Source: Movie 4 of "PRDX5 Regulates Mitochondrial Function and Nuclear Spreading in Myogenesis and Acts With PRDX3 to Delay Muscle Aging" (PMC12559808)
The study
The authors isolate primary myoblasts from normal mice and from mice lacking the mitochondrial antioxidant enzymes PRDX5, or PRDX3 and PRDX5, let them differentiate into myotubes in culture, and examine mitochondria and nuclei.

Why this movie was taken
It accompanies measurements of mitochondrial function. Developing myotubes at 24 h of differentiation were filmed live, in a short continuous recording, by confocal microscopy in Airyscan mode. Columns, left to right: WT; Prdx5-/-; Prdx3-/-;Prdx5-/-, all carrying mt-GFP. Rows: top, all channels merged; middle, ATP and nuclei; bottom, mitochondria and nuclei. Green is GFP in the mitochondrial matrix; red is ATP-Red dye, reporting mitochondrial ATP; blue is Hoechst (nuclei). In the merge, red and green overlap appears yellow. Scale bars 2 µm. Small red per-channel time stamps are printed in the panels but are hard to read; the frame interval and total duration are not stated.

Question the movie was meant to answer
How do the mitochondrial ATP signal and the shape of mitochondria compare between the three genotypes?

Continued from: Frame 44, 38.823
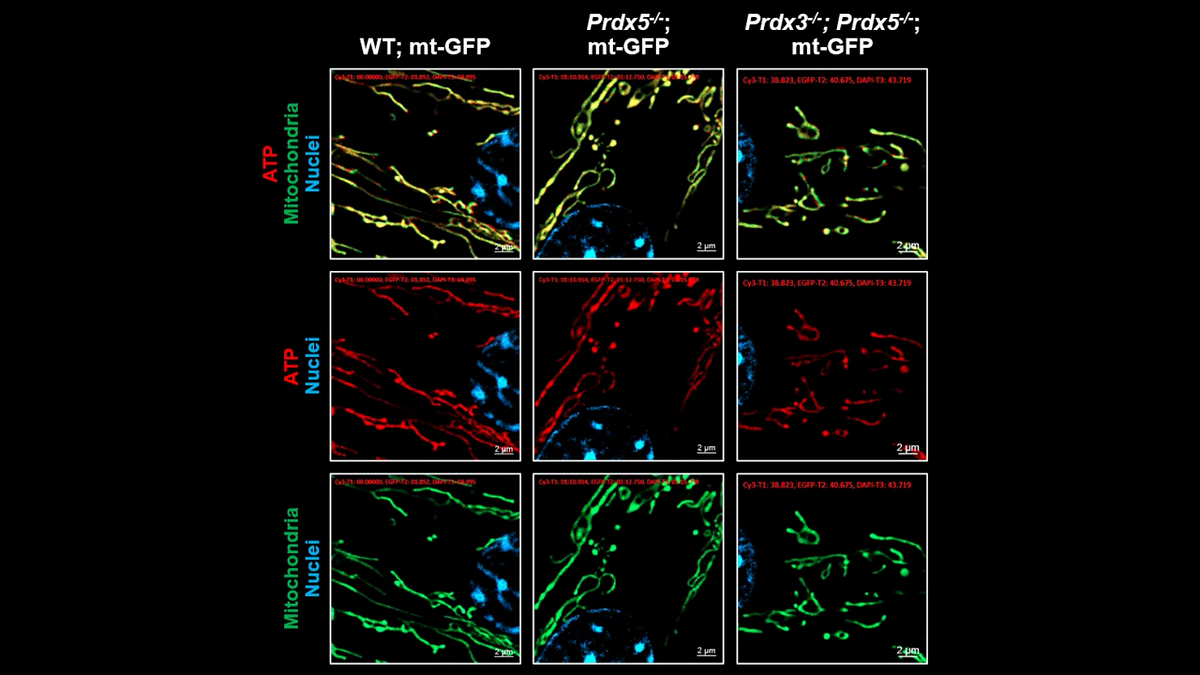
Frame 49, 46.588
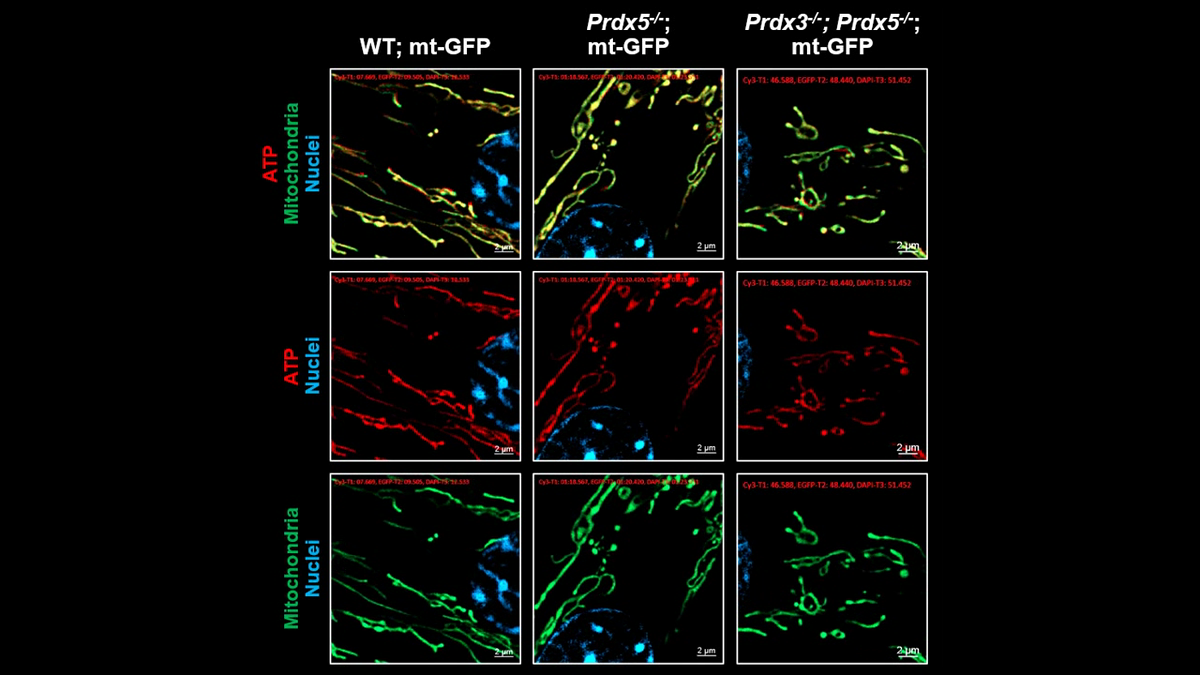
The WT piece that parted from the central mitochondrion now behaves as a separate organelle, which strengthens the case for fission. Over about 8 s it straightens into an upright rod a little over 1 µm long, its ATP-Red and GFP slightly apart because it is still moving, while the stump of the central mitochondrion keeps its own hooked end. The oblique tubule on the side away from the nucleus shrinks to a short hook in both signals, and a thin separate rod appears beside it; retraction, division or a change of focus could each leave this, and no constriction is visible.

In the double knockout, the triangle rounds into a ring with a prong, so one closed curl changes outline freely. The central tubule's hooked end partly uncurls toward its neighbours but still falls about 1 µm short, so the contact is not restored. The nucleus slides farther out of the field; its visible part stays nearly as bright, which argues for movement rather than loss of focus.

Prdx5-/- loops largely hold while spheres shift slightly. ATP-Red still follows the matrix GFP in every genotype and remains weakest in the double knockout.

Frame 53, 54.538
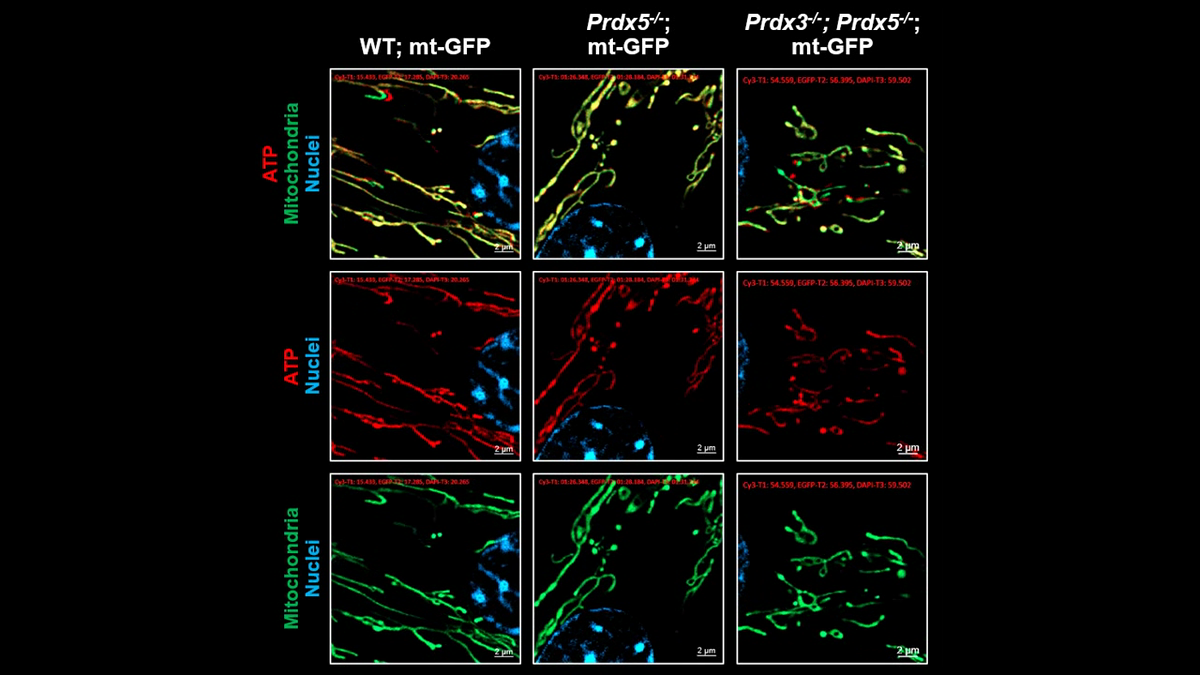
The double-knockout mitochondria now undergo fast pulling from several directions, in a matched interval of about 8 s. The ring with a prong is drawn into an angular, branched shape with an arm ending in a bulb, and the strand on its nuclear side now reaches it. In the arm, the matrix GFP bulb lies about 1.2 µm closer to the nucleus than the earlier-captured ATP-Red spot. If both mark one bulb, that is roughly 0.6 µm/s, a plausible speed for microtubule motors, so loss of both enzymes has not stopped fast transport. ATP-Red looks patchier here, but motion between channels could explain that better than ATP loss.

In WT, the rod that parted from the central mitochondrion turns and shifts about 1 µm toward the nucleus, independently of the stump it left. The short hook lengthens into a hairpin, its GFP leading away from the nucleus, while the two signals coincide along most of the central mitochondrion, so that has probably paused.

In Prdx5-/-, a thin tail a few micrometres long withdraws or leaves focus; the main loops hold.

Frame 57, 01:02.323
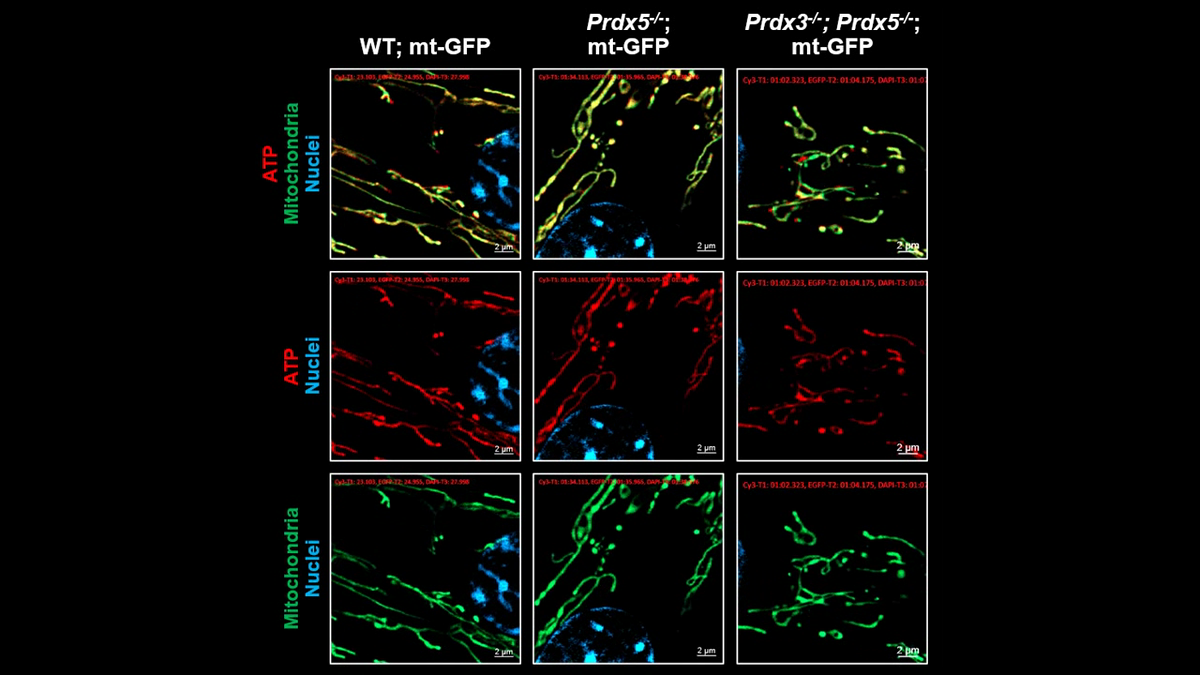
The double-knockout mitochondria are being stretched over a matched interval of about 8 s: the angular ring flattens into a narrow wedge, still enclosing a small gap, within a nearly straight strand at least 8 µm long that includes tubules lying on both sides of it. An upright branch now rises from it and meets or overlaps the central tubule, as expected if a motor pulls out a side arm, but the contact does not prove fusion. ATP-Red runs more continuously along the straightened strand, supporting movement between channels, rather than ATP loss, as the main source of the earlier patchiness. The stamp now repeats that of the opening double-knockout GFP panel, so its branched shapes there show this same moment and are not independent evidence.

In WT, the hairpin opens into a short fork. The paired spots' GFP lies just below their ATP-Red, so they are moving again after the suggested pause. A thin thread appears above them, through extension or entry into focus.

In Prdx5-/-, the stem of the coil beside the nucleus straightens and loses its short side branch, while the other loops hold and spheres move only slightly. ATP-Red remains weakest in the double knockout.

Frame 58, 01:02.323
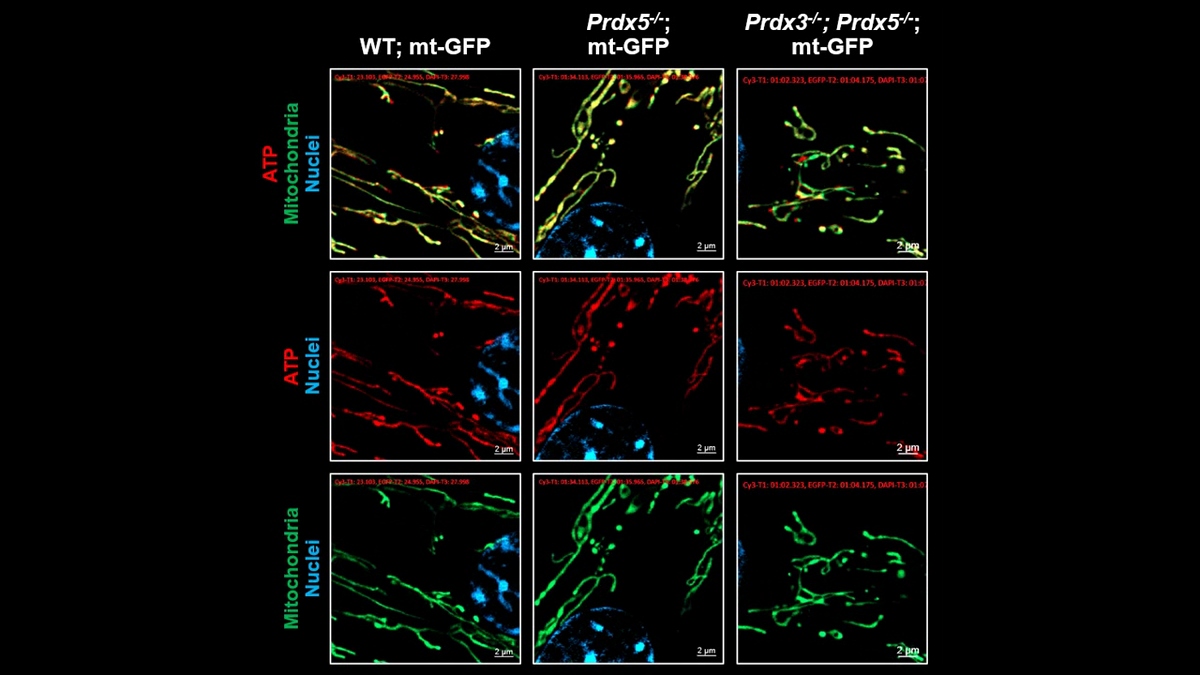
The mitochondria show no biological change here: every panel repeats the previous image with the same time stamps, so no new moment was recorded. The still forks, strands and spheres therefore cannot be read as a pause in transport, and the double knockout's contact between its upright branch and central tubule remains unresolved between fusion, touching and overlap.

The held image does help with the ATP comparison. The stamps have different zeros, but each recording has by now run for about 94 s, so all three cells have been filmed for the same time. WT ATP-Red, relative to matrix GFP, has stayed about where it began, Prdx5-/- has stayed lower, and the double knockout is lowest, so bleaching during the recording does not easily explain the dimmer double-knockout signal. Lower mitochondrial ATP is possible, but dye loading, display settings, focus, earlier light exposure and cell-to-cell variation could also contribute, and one field per genotype cannot separate them.

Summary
Mitochondria in these young myotubes behave as elastic tubules, probably pulled and released by cytoskeletal motors, while ATP-Red stays with their matrix GFP. Clock times here follow the double knockout; the three recordings have different zeros, each covers about 94 s, and the opening frame mixes time points.

WT long tubules persist while others extend, recoil and touch briefly. The best fission candidates are also in WT: a short mitochondrion near the nucleus parts into two bodies by 8 s, and the central mitochondrion sheds a rod just over 1 µm long by 39 s, which then turns and moves on its own. Constriction was not caught in either.

Prdx5-/- mitochondria change least from one time point to the next: long tubules and loops mostly hold while spheres jostle and one coil slowly opens. In the double knockout, mitochondria reshape about as much as in WT: a triangle opens by −15.5 s, a knot at 8 s closes into a triangle at 31 s, rounds into a ring at 47 s and is stretched into a long strand by 62 s. Its contacts formed and broke without proven fusion, and no mitochondrion visibly lost ATP signal abruptly.

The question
The movie answers partly. WT mitochondria are mostly long, thin and aligned (−7.7 to 62 s). Prdx5-/- keeps long tubules but adds loops and spheres throughout. The double knockout has mostly shorter rods, curls, rings and beads (clearest at −7.7, 23 and 47 s), although 62 s shows that longer strands can still form.

ATP-Red labels mitochondria in every genotype. Relative to matrix GFP it averages about 0.85 in WT, 0.70 in Prdx5-/- and 0.58 in the double knockout, and this order holds at every time point, fitting lower mitochondrial ATP. Lower ATP production is known with PRDX3 loss (PMC7070531). The Prdx5-/- gap is less secure, because it disappears in the brightest mitochondria. One field each, unknown display scaling, dye loading and focus prevent a firm ATP ranking, and the movie cannot show that shape changes cause ATP changes.

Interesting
1. Double-knockout rings can be temporary folds: one cluster passes through triangle, open pieces, knot, triangle, ring and stretched strand (−31 to 62 s). Rings in still images may therefore overstate permanent damage. I am fairly sure of the shape changes, less of their cause, or whether the ring's ends fused. Fast volume imaging with microtubule or motor inhibition would test pulling.

2. Prdx5-/- spheres retain GFP and ATP-Red throughout, and the larger ones carry at least as much ATP-Red relative to GFP as nearby tubules, so they may be energized rather than dead remnants. In neural cells, hydrogen peroxide produced spherical, hyperpolarized mitochondria (PMC5320486), but uncoupled tubules can also shorten into spheres without fission (PMC5762872). I am confident of the signals, not of function or origin. Photoactivated matrix GFP, a membrane-potential dye and electron microscopy would test this.

3. The double-knockout nucleus retreats nearly 3 µm over 94 s. Mitochondria drift 0.5 to 1.5 µm the same way, so roughly 1.5 to 2 µm is movement of the nucleus relative to them. A bright chromatin spot moves out of the field with it, and the visible Hoechst signal stays nearly as bright, so focus loss is a poor explanation. The WT nucleus shifts under 0.4 µm and the Prdx5-/- nucleus about 0.6 µm. Kinesin-1 and dynein position muscle nuclei in flies (PMC4270490), but nothing here reports motors. I am moderately sure of the movement; many nuclei per genotype, with microtubule disruption, would test any link to PRDX loss.

